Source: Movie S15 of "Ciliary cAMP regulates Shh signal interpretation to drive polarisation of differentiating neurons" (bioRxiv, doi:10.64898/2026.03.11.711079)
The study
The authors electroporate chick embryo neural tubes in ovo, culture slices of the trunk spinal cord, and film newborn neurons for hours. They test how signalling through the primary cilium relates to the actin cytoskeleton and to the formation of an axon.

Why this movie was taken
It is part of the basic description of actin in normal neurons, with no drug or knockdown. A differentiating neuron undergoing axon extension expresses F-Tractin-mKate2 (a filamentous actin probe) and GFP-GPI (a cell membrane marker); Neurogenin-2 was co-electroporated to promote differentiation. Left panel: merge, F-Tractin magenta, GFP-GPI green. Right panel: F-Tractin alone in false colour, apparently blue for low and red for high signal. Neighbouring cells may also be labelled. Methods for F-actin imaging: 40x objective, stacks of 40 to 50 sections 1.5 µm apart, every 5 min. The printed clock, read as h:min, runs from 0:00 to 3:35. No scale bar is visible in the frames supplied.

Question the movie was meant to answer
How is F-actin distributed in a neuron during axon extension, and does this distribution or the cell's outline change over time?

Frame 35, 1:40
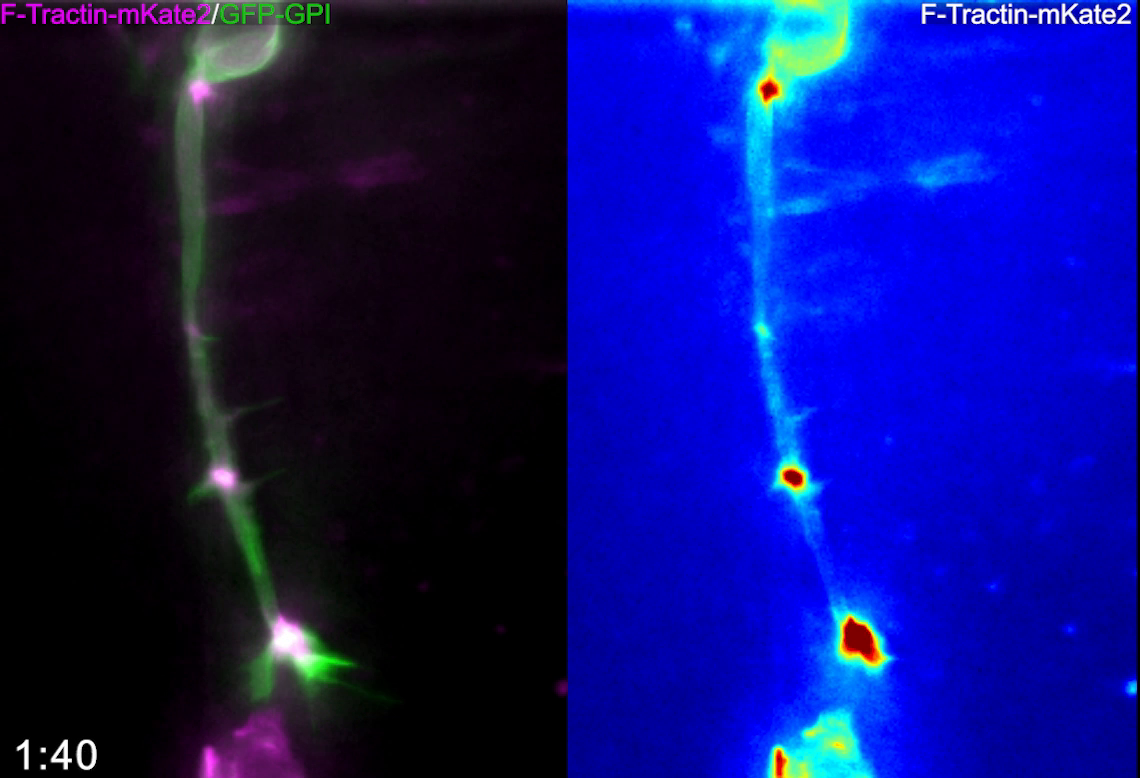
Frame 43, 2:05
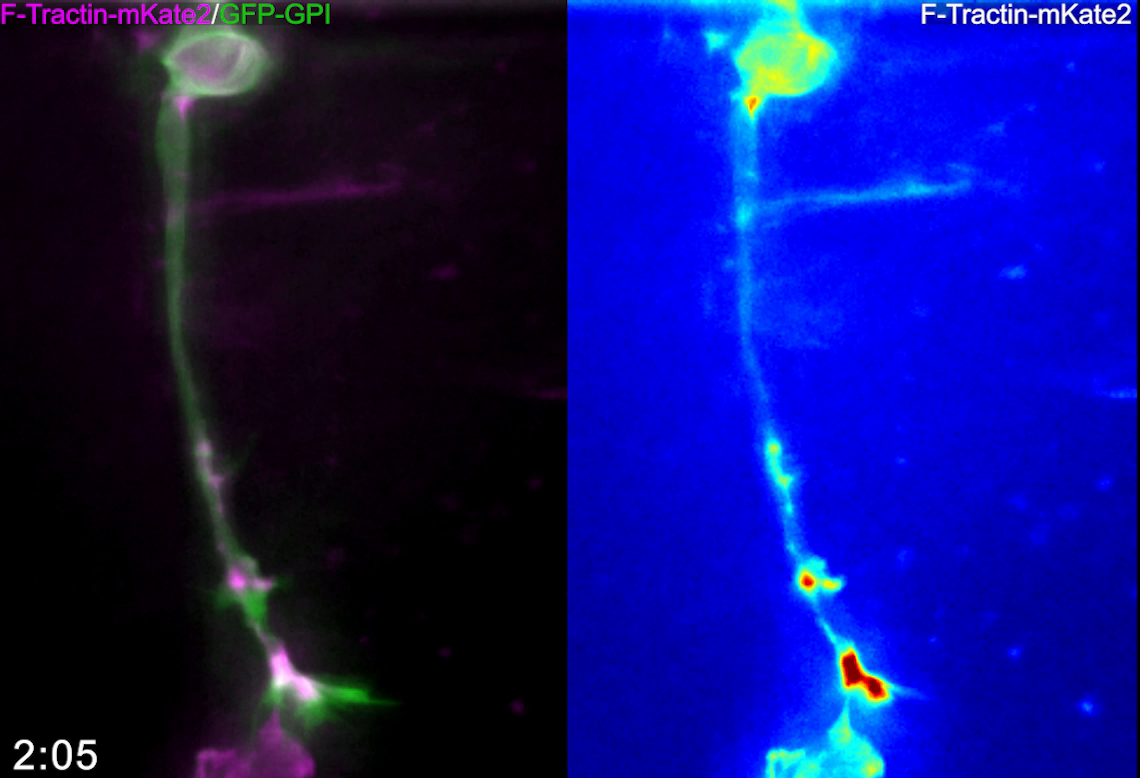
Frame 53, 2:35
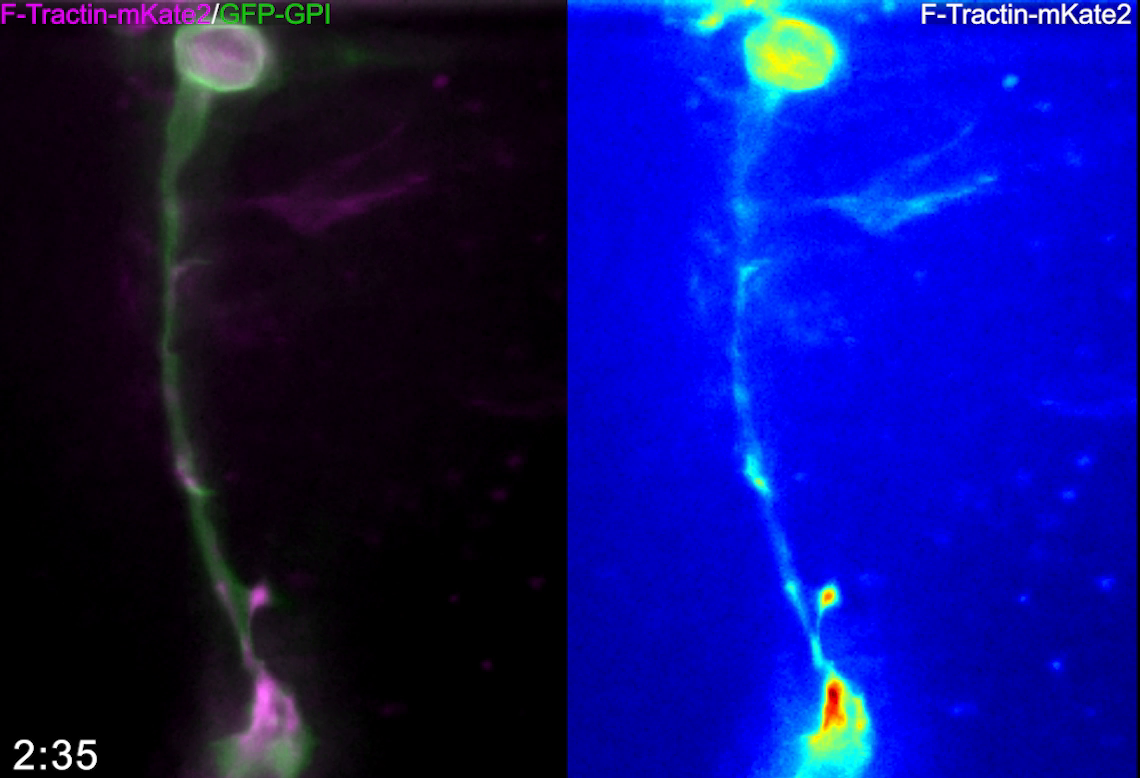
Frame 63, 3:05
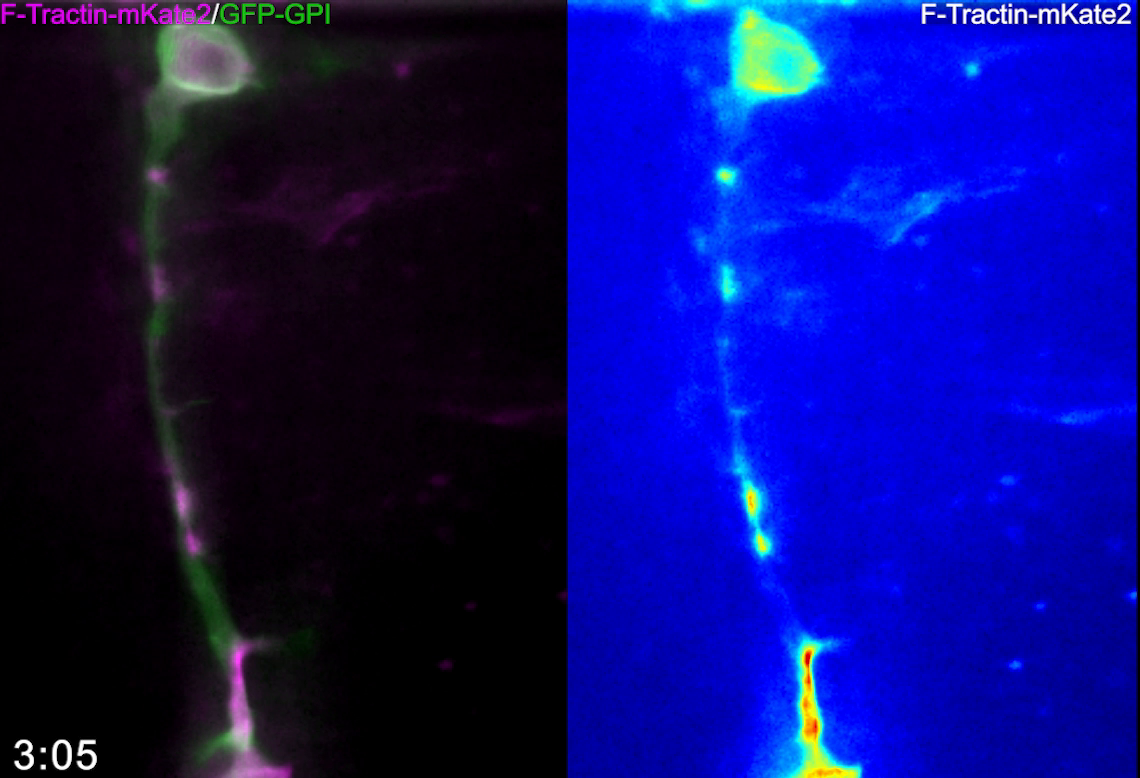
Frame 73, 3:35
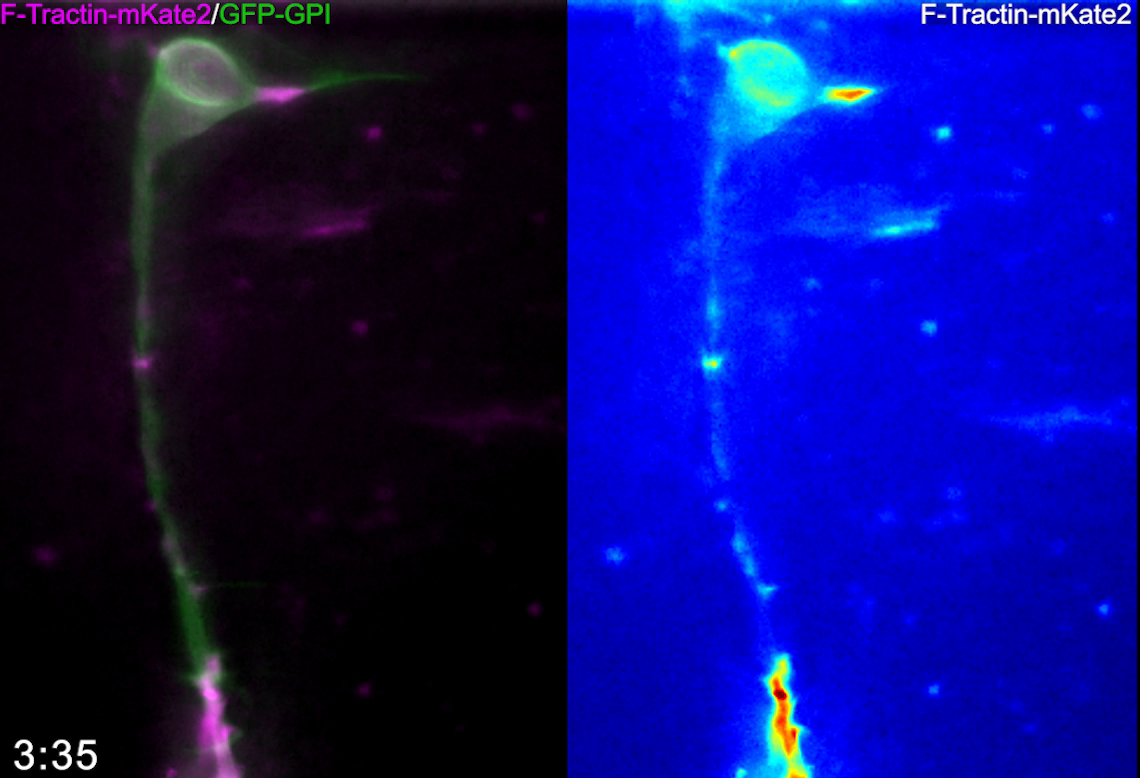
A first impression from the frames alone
An intense F-actin focus appears on a second somal process and moves outward. Frames show the soma drawing out a point by 3:20, an intense F-Tractin focus there at 3:25, and its outward displacement along a slender GPI-rich process by 3:35. Faint membrane along this direction is already visible earlier, so the process may pre-exist. Inference: the neuron may be reactivating a remnant process or starting a dendrite or second neurite while the axon is still present. Newborn chick spinal neurons are known to withdraw an apical process before axon extension, so renewed actin activity in this direction would be unexpected.

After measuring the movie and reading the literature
Axon-bearing neuron suddenly sprouts an actin-rich side process
In one film, a young chick spinal neuron that already has an axon suddenly shows a thin process on its cell body, with a bright clump of actin creeping outward along it for the last ten minutes recorded.

Newborn chick spinal neurons withdraw their apical process and send one axon toward the ventral midline. What does the cell body do once the axon is out? What cannot be settled comes first: this is one cell, the film stops before the outcome, and no marker identifies the structure.

The event itself is real. The film's 73 frames are 44 true images, so frames 66-73 give five time points. At 3:15 the soma has a small spike. At 3:20 a sharp membrane process about 15 um long joins it. At 3:25 a bright F-actin focus sits at its base, and by 3:35 it has moved about 3 um outward, both edges advancing, while the soma shifts slightly the other way. The soma dims meanwhile, excluding simple brightening. The scale is estimated from Figure 4B.

Whether the process is wholly new is less certain. Faint green in this direction is visible earlier, mostly a drifting blur separated from the soma, but a thin precursor is possible.

Comparison cells make the finding more ordinary and limit it. In 3 of 5 other movies, a control neuron with an axon carries an actin-rich somal process. In none does it arise on film. In S22, actin moves out along it and back, and the process is gone by 4:20 while the axon stays. In S20 a long process shortens. In S24 it is present before the axon is long and a tapered corner remains. So processes are shared, but abrupt appearance is 1 of 4 and outward-moving actin 2 of 4.

I favour a transient actin-driven protrusion of the soma, about 60%. The same cell makes side protrusions on its axon just as abruptly, and the authors describe such behaviour on axons and on somata before axon formation, with axonal foci entering protrusions. A remnant apical process (20%) and a dendrite or second neurite (15%) remain open; transience and cause are inferred.

The paper does not report this event; Figures 4B and S4B end at 1h30. But Figure 4D marks an actin focus on a somal process in a control, and Figures 5 and S6 show others. Outward somal actin waves are known from cultured neurons before polarization and from cortical neurons.

What is left is modest: one example of a somal process appearing after the axon. Counting such events in the existing control films would show whether it is common.

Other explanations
1. Leftover apical process, late or reawakened, about 20% (judgement). For: S20 process is long at the start and its end moves from x 418 to about 102 over frames 1-31, with one outlier; S24's is there from the start; faint ridge before 3:20 in S15. Against: smooth soma edge and dark gap in S15 before 3:15. The soma is partly out of the field early on, so its history is unseen.
2. Start of a dendrite or second neurite, about 15%. For: cone-shaped soma, growth-cone-like focus, S24 persistence. Against: S22 and S20 lose theirs (2 of 3). No marker.
3. Another cell, or material entering the projected depth, about 5%. Against: GFP outline continuous with the soma and the soma changes shape with it. Stacks span about 60-75 um (sections x spacing); whether the movie is a full projection is not stated in the text I read.
4. Effect of F-Tractin, Neurogenin-2 or light: cannot be tested here. Actin probes are reported to alter neuron shape (PMC5690639, abstract only).

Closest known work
Nearest opened: PMC4805541. Same: actin waves leave the soma and travel out along a process, followed by growth. Differs: culture, before single axon formation, 2-3 um/min against about 0.3 here, and the neurite precedes the wave.
PMC13538037 (opened): soma-initiated actin waves and neurite oscillation before polarization; cortical neurons, including slices.
PMC6168249 (opened): fly dendrite actin blobs, average 1.4 um/min, mark future branches.
PMC7252506 (opened): same lab, chick; apical process withdrawal and cilium remodelling around axon initiation; passages read do not describe later somal processes.
PMC6584357 (abstract only): zebrafish spinal neurons make two transient basal protrusions before the axon.
Left as new: one filmed example of abrupt process appearance with an outward focus on the soma of a chick neuron that already has an axon.

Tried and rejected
Drift: rejected, soma and focus move oppositely. Display rescaling: rejected, soma signal falls as the focus appears. Duplicate frames: real, 8 frames are 5 time points. "Repeatedly sprouts in control neurons": dropped, abrupt appearance seen in 1 of 4. Brightest-pixel tracker and threshold tip finder: unreliable, replaced by segmentation and ridge counts. Ridge count before 1:40 is contaminated by the soma. In S22 the focus test found no separate object in frames 90-125 because process and soma merge; its soma edge has one outlier (243), and its frames blend between time points. S20 red-focus positions jump between structures and were not used. Searches for somal processes on axon-bearing chick neurons gave no direct match.

